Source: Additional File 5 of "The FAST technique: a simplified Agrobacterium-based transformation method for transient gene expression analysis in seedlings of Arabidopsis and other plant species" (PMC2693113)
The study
The authors soak young, intact Arabidopsis seedlings in a medium containing Agrobacterium tumefaciens and the surfactant Silwet L-77, so that plant cells temporarily express introduced genes, and test how the method can be used to study proteins in living seedlings.

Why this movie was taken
It follows organelles in one living cotyledon cell of a wild-type seedling after 40 hr cocultivation (0.005% Silwet L-77, bacteria at OD600 = 0.5). The cell expresses two fluorescent organelle markers, both driven by the double 35S promoter: Peroxisome-CFP (shown in red) and Mitochondria-YFP (shown in green). It is a single two-colour view from a widefield fluorescence microscope. 60 images, one per second, for 1 min. No clock or scale bar is visible in the frames supplied; the objective and the cotyledon cell type are not stated for this movie.

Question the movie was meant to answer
Where are the two marker signals in a transformed cell, how do they relate to each other, and what, if anything, do they do over one minute?

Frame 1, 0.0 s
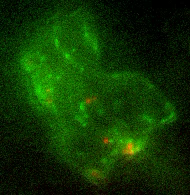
This cotyledon cell has received T-DNA from Agrobacterium and now makes two fluorescent proteins from the double 35S promoter, one imported by mitochondria and the other by peroxisomes. Its lobed outline suggests an epidermal pavement cell. In such cells a large vacuole usually presses the cytoplasm into a thin cortical layer and a few strands, where myosin XI motors carry organelles along actin. The two organelles also share metabolism: in seedlings, peroxisomes break down stored fatty acids and mitochondria respire the products, and in light both take part in photorespiration. The movie tests whether the two markers stay distinct in a living transformed cell and whether their organelles move.

At this moment the cell has sorted the markers at least partly. Mitochondria-YFP marks spots and short streaks, many near the margin and in the lobes, over a haze that could be out-of-focus mitochondria or unimported protein. Peroxisome-CFP marks far fewer, compact bodies: several lie alone or beside mitochondria in the cell's middle, and a cluster sits in a mitochondria-rich patch near the lower edge. There the signals overlap, probably because organelles crowd together in thicker cytoplasm, since widefield stacks depths; a shared compartment is less likely given the separate bodies elsewhere. One frame cannot show motion.

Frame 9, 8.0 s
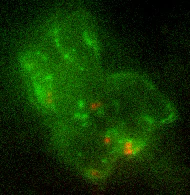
The two kinds of organelle now prove mobile, and they move separately. The pair of peroxisomes in the cell's middle travels together, drifting steadily away from the mitochondrion beside it by about 4% of the cell's length, while that mitochondrion barely shifts. The cell outline and several mitochondria in the upper lobe also hold still, so this is not drift of the sample. The separation shows that these neighbours are distinct bodies and not firmly tethered.

Near the opposite margin, one of two peroxisomes shuttles: it edges away from its neighbour until about 4 s, darts back against it by 6 s and backs off part way by 8 s, while the neighbour stays put. The lone peroxisome below hardly moves, and central mitochondria rearrange locally. Such uneven behaviour fits organelles that intermittently engage actin through myosin XI, probably with some passive jostling; uniform bulk streaming would move neighbours together. Neither motor nor actin is labelled, though.

The peroxisome cluster in the crowded lower patch, which already held at least three bodies and a fainter one at 0 s, draws into two bright lobes. A blurred band of Peroxisome-CFP also builds between the patch and the lower lobe from about 4 s, probably peroxisomes out of focus along that margin or in a neighbouring cell.

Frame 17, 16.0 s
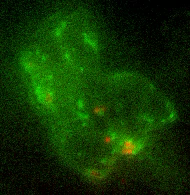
The organelles keep moving in short runs and pauses, each on its own schedule. The central peroxisome pair continues its joint drift until about 10–11 s, then stalls beside a faint mitochondrion and stays there. This fits intermittent engagement of a motor with its track, or capture in a pocket of cytoplasm. It is no evidence of a functional contact, since the two could lie at different depths.

In the upper lobe, a chain of mitochondria changes form from about 11 s: its lower part withdraws toward the lobe tip, leaving a short, thick streak tilted the other way, while a separate mitochondrial spot at the lobe's base stays where it was. The streak nearby barely moves, so the force is local, perhaps from transport along or rearrangement of an actin bundle; fusion cannot be judged at this resolution.

Near the left margin, the shuttling peroxisome returns to its neighbour by 10 s and stays close; the two look like one body in most frames but separate slightly at 13 and 16 s, so they are probably pressed together or stacked in depth. The lone lower peroxisome still hardly moves.

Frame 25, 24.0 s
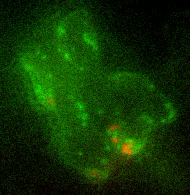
The central peroxisome pair resumes its run: it stays beside the faint mitochondrion until about 17 s, then travels toward the crowded lower patch, covering roughly an eighth of the cell's length by 24 s. The mitochondrion stays behind almost in place, so their association was brief or only apparent, and the earlier stall was a pause rather than lasting capture. The two peroxisomes remain together while tilting slightly, as if they share a track or are attached to each other.

The lone peroxisome beside the patch, nearly still before, now shifts sideways toward the cluster. A faint Peroxisome-CFP spot also runs in from below at about 3–5% of the cell's length per second from 16 to 18 s, then is lost in the blurred band between the patch and the lower lobe, perhaps in deeper cytoplasm or a neighbouring cell. The patch probably lies where cytoplasmic strands meet; actin is not labelled, so this is a guess.

Within the cluster, a peroxisome draws away on the side facing the cell's interior from about 17 to 21 s, so that four bodies resolve, then the group packs together again by 22–23 s. The central mitochondria only realign locally, which again argues against bulk flow carrying everything along.

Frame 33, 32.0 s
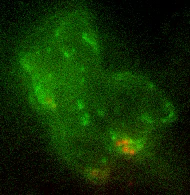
The peroxisome pair completes its run into the crowded lower patch. It draws level with the lone peroxisome by about 27 s, passes it and joins the cluster by 31–32 s, although individual identities become uncertain once they crowd. The lone peroxisome, which had been shifting, now barely moves, and a mitochondrion stays at the patch's near edge. Passing a near-stationary neighbour again favours selective, probably actin–myosin-driven transport over bulk flow. The patch gathers peroxisomes, but whether it holds them or merely lies on their route is open. The blurred Peroxisome-CFP band between the patch and the lower lobe fades from about 24 s, while the lower lobe's own signal spreads by about a quarter, as if peroxisomes in that band moved into the lobe; depth is unresolved, so this is a guess.

At the left margin, the single unresolved peroxisome body separates into two by 25 s and stays so, which supports the earlier reading of close packing rather than fusion.

Near the tip of the upper lobe, the short thick mitochondrial streak lengthens and thins around 27–28 s, then dwindles to a faint spot while the neighbouring streak keeps its place and shape. Its mitochondria probably spread apart or left the focal plane; rapid loss of the protein is unlikely.

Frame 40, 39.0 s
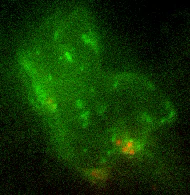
The peroxisomes that reached the crowded patch stay there and only rearrange, so fast travel has given way to local shuffling. At least four bodies resolve. By about 36 s, one has left the body at the patch's near edge and moved closer to the two deeper ones, while the near-edge body hardly shifts. Staying for several seconds hints at retention, perhaps by slower or tangled tracks, but could equally be a long pause.

At the base of the upper lobe, a second group of mitochondria gathers: separate spots form a short row by 34–36 s and a bright, compact streak by 39 s. The streak that dwindled nearer the lobe tip does not recover and remains a faint spot, and the large neighbouring streak keeps its place. The base group could have gained mitochondria from the tip or risen into focus; the frames do not show which.

One small mitochondrion travels from above the cell's middle toward the crowded patch, covering about 12% of the cell's length from 32 to 38 s at a steady, slow pace, while the one just above it never moves. It heads along the same general direction the peroxisome pair took, so mitochondria too seem to move individually, probably along actin.

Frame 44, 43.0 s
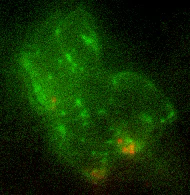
Mitochondria in the cell's middle and lower part become more mobile. From frame to frame their pattern now changes faster: over three seconds it kept a correlation near 0.68 until 38 s, and only about 0.5 by 42–43 s. Mitochondria at the right lobe's tip and along the upper left margin keep their pattern as before, so a focus change of the whole cell is unlikely. Something local, perhaps more active actin–myosin transport, has probably been switched on; the imaging light could contribute, but nothing here reports the trigger.

At the left margin, the two organelles part again, this time with the mitochondrion as the mover. It sits beside the peroxisome pair until 41 s, edges away at 42 s, and by 43 s what is probably the same mitochondrion lies clear of them, toward the lower lobe, while the peroxisomes stay nearly in place. Earlier, peroxisomes left a mitochondrion behind, so either organelle can move without the other.

Further down that margin, a diffuse mitochondrial signal sharpens into a brighter group from 41 to 43 s, and spots line up between the lower lobe and the patch. Mitochondria are probably gathering or rising into focus; new synthesis or import of the marker would be too slow. At the upper lobe's base, the compact streak loosens into a bent form at 42 s and then a line of spots extending toward the cell's middle. The peroxisomes in the crowded patch only shuffle, which extends their stay but does not establish tethering.

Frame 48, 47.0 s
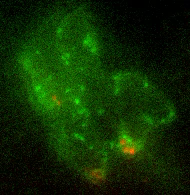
Mitochondria now make the fastest moves, while the peroxisomes beside them stay nearly in place. What is probably the mitochondrion that left the marginal peroxisome pair reverses after 43 s, passes the pair by 45 s and continues toward the upper lobe, slowing by 47 s. The lower peroxisome only swings a little around its partner. Such a reversal argues against one-way bulk flow; switching between oppositely oriented actin filaments could explain it, though neither filaments nor motors are labelled.

Further down that margin, the gathered mitochondria stretch, turn inward at 46 s and form a compact streak nearer the cell's middle at 47 s, so they probably travel as a group along a strand.

The upper-lobe mitochondria open into a loop at 45 s, then a row, and regroup by 47 s, another cycle of reversible rearrangement.

In the crowded patch, the peroxisomes stay put; three bodies now resolve, probably because two overlap.

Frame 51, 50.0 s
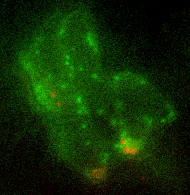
A group of mitochondria now makes a fast, directed run into the crowded lower patch. The compact streak that formed near the lower left margin covers roughly 8% of the cell's length per second, turns to lie along its path, reaches the patch's edge by 49 s and merges into its signal by 50 s. It passes a small mitochondrion that barely moves, so this is selective transport, probably by myosin along an actin strand, rather than bulk flow. Peroxisomes entered the patch earlier from another direction, which strengthens the idea that routes converge there. The three resolved peroxisome bodies already inside hardly move.

At the left margin, the peroxisome pair spreads apart from 48 to 50 s, widening its gap by more than half. The upper one shifts toward the upper lobe and its partner slightly the other way, further evidence against fusion or a rigid link.

In the right lobe, an inward mitochondrial streak leaves its place by 49 s. A faint, blurred group appears further along the same line, about 7% of the cell's length nearer the patch, at 49–50 s, so its mitochondria are probably travelling toward the patch somewhat out of focus, though dispersal cannot be excluded.

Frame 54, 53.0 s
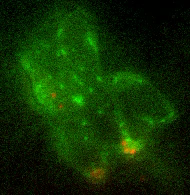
The mitochondria now gather in one place and line up in another, while the peroxisomes stay nearly in place. In the cell's middle, a loose group draws up beside a bright, nearly stationary mitochondrion, tightens at 52 s and forms one compact body by 53 s. Crowding is likelier than fusion, which widefield cannot resolve here.

At the crowded patch, the incoming group is no longer distinct at the edge. Mitochondria-YFP instead forms a tapering line from 51 s, which begins where the blurred group from the right lobe lay a second earlier and leads to the patch. Mitochondria have probably aligned along a cytoplasmic strand, supporting the idea of converging routes, though whether those in the line enter or leave is unclear.

The mitochondrial group at the base of the upper lobe now empties toward the cell's middle: its spots string out into a file from 51 s. What is probably its leading member runs toward the patch side at about 6% of the cell's length per second from 52 to 53 s, with others following, while a small mitochondrion they pass stays exactly where it was. This again favours selective transport along a shared track.

The marginal peroxisomes separate slightly more, now because the lower one shifts inward. The three in the patch barely move, extending their stay.

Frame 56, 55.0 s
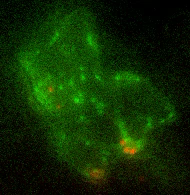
Mitochondria keep making fast runs along what looks like a shared route through the cell's middle. What is probably one small group leaves the base of the upper lobe, covering about 6% of the cell's length in the first second and 12% in the next, and by 55 s has drawn close to a faint mitochondrion that never moves. Others ahead of it shift past the compact central body toward the side of the crowded patch. Such speeds beside still neighbours again suggest myosin-driven transport along actin, although identities are uncertain at one image per second.

The compact central body changes shape at 54 s and loosens by 55 s, leaving one bright mitochondrion with fainter neighbours, which supports temporary crowding over fusion.

In the right lobe, a mitochondrial streak swings toward the patch, forming a second line opposite the persistent tapering one and strengthening the idea of converging strands.

The upper marginal peroxisome moves further toward the upper lobe, widening the pair's gap by about 45%. The three in the patch stay.

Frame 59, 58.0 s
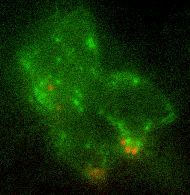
A group of mitochondria now feeds into the crowded patch, which helps settle the direction left open at 53 s: at least these are entering. Two loose groups beside the central body stretch along the route at 56 s and appear as one compact oval at 57 s. By 58 s the oval is gone and the tapering line from the patch reaches back to where it was, so the mitochondria probably joined the line and spread along it.

Meanwhile, a small mitochondrion from below closes on the nearly still central one, and another climbs toward the upper lobe. Opposite directions among neighbours again favour individual transport over one-way flow, probably by myosin on differently oriented actin filaments.

The three peroxisomes in the patch and the marginal pair barely shift. However, a faint Peroxisome-CFP body below the patch moves rapidly away and is lost by 58 s. It is probably a peroxisome, perhaps in deeper cytoplasm or a neighbouring cell, so fast peroxisome motion may not have stopped everywhere.

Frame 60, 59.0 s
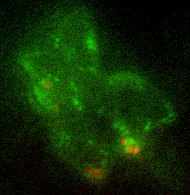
Mitochondria are probably still moving into the crowded patch: the far end of their line draws back toward it by roughly 5% of the cell's length, while the part nearest the patch stays filled. This fits entry, though loss of focus at the tip could contribute. Beside the central mitochondrion, which stays put, the upper companions shift the other way, toward the upper lobe, so neighbours still travel in opposite directions. A bright mitochondrion at the right lobe's upper edge drops from view, having moved or left focus.

The three peroxisomes in the patch remain, with mitochondrial signal concentrated between them; the marginal pair shifts only slightly outward. A faint, blurred Peroxisome-CFP body is now visible below that pair, probably another peroxisome rising toward the focal plane.

Over the minute, Peroxisome-CFP and Mitochondria-YFP marked mostly separate organelles that met, crowded and parted without lasting coupling. The clearest peroxisome run came before 32 s, whereas mitochondria across the cell's middle and lower part became more mobile from about 39 s, so the two populations were not active in step. Their runs, pauses and reversals show active cytoplasm in this transformed cell and fit myosin-driven transport on actin, but testing that would need actin labelling or inhibition.

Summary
This transformed cotyledon cell, probably an epidermal pavement cell, moves mitochondria and peroxisomes individually, in runs, pauses and reversals. A peroxisome pair drifts from the cell's middle, stalls at about 11–17 s, then travels into a crowded lower patch by 31–32 s, leaving a nearly still mitochondrion behind. Peroxisomes then mostly shuffle within the patch, with three bodies resolved at 59 s. Two marginal peroxisomes close up by 10–11 s, separate by 25 s and spread apart from 48 s. Mitochondria are fairly quiet at first; from about 39 s those in the middle and lower part become clearly more mobile, while those at the right lobe's tip and upper left margin do not. One group enters the patch at 49–50 s, a group at the upper lobe's base gathers by 39 s and empties toward the middle from 51 s, and a line of mitochondria probably feeds the patch from 51 s. Neighbours that stay still or move oppositely argue against uniform bulk flow. In other plant cells, myosin XI on actin drives such movement, directly or possibly by hitchhiking on other organelles (PMC13680970); here that is an inference. Exchange between organelles could support their shared metabolism, but the movie does not test this.

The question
The movie answers partly. Peroxisome-CFP marks a few compact bodies, and Mitochondria-YFP marks more numerous spots and streaks over a haze. Isolated peroxisomes carry no detectable Mitochondria-YFP, so the markers are well separated where organelles lie apart. Location and mobility are clear: separate bodies are visible at 0 s, and the peroxisome pair has left its neighbouring mitochondrion by 24 s. At 43 s a mitochondrion instead leaves a peroxisome pair. By 53 and 59 s the marginal peroxisomes lie apart while mitochondria have rearranged, so the organelles meet without lasting coupling in these cases. The relationship inside the crowded patch remains unresolved, because widefield imaging stacks depths and cannot separate contact from overlap. The movie identifies neither motor nor track.

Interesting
First, mitochondria speed up from about 39 s, after the clearest peroxisome run has ended. I am confident of the change, since still regions of the same cell serve as controls, but not of its cause. In other leaf epidermis, mitochondria but not peroxisomes moved faster after high light with limited gas exchange (PMC13012880); a response to the imaging light is one guess. Repeats with lower light and longer baselines would test it.

Second, the lower patch receives both organelles from different directions. Strands may converge there, perhaps near the nucleus. Arrival is clear; lasting accumulation is not, because Peroxisome-CFP signal in the patch rises until about 26 s and is back near its starting level by 59 s, through bleaching, overlap or unseen departures. Actin and nuclear markers, confocal stacks and actin disruption would help. The arriving pair travels together until about 31 s, so its members could share a track, be tethered or be completing division.

Third, Peroxisome-CFP signal in the lower lobe, compact at 0 s, covers about 70% more area by 59 s, mostly by 32 s, after a blurred band between lobe and patch builds and fades. Mitochondria-YFP there does not rise with it. Peroxisomes may be gathering in a second site; confidence is low, since the signal is blurred and may include a neighbouring cell. Fast volumetric imaging with a plasma-membrane marker would decide.

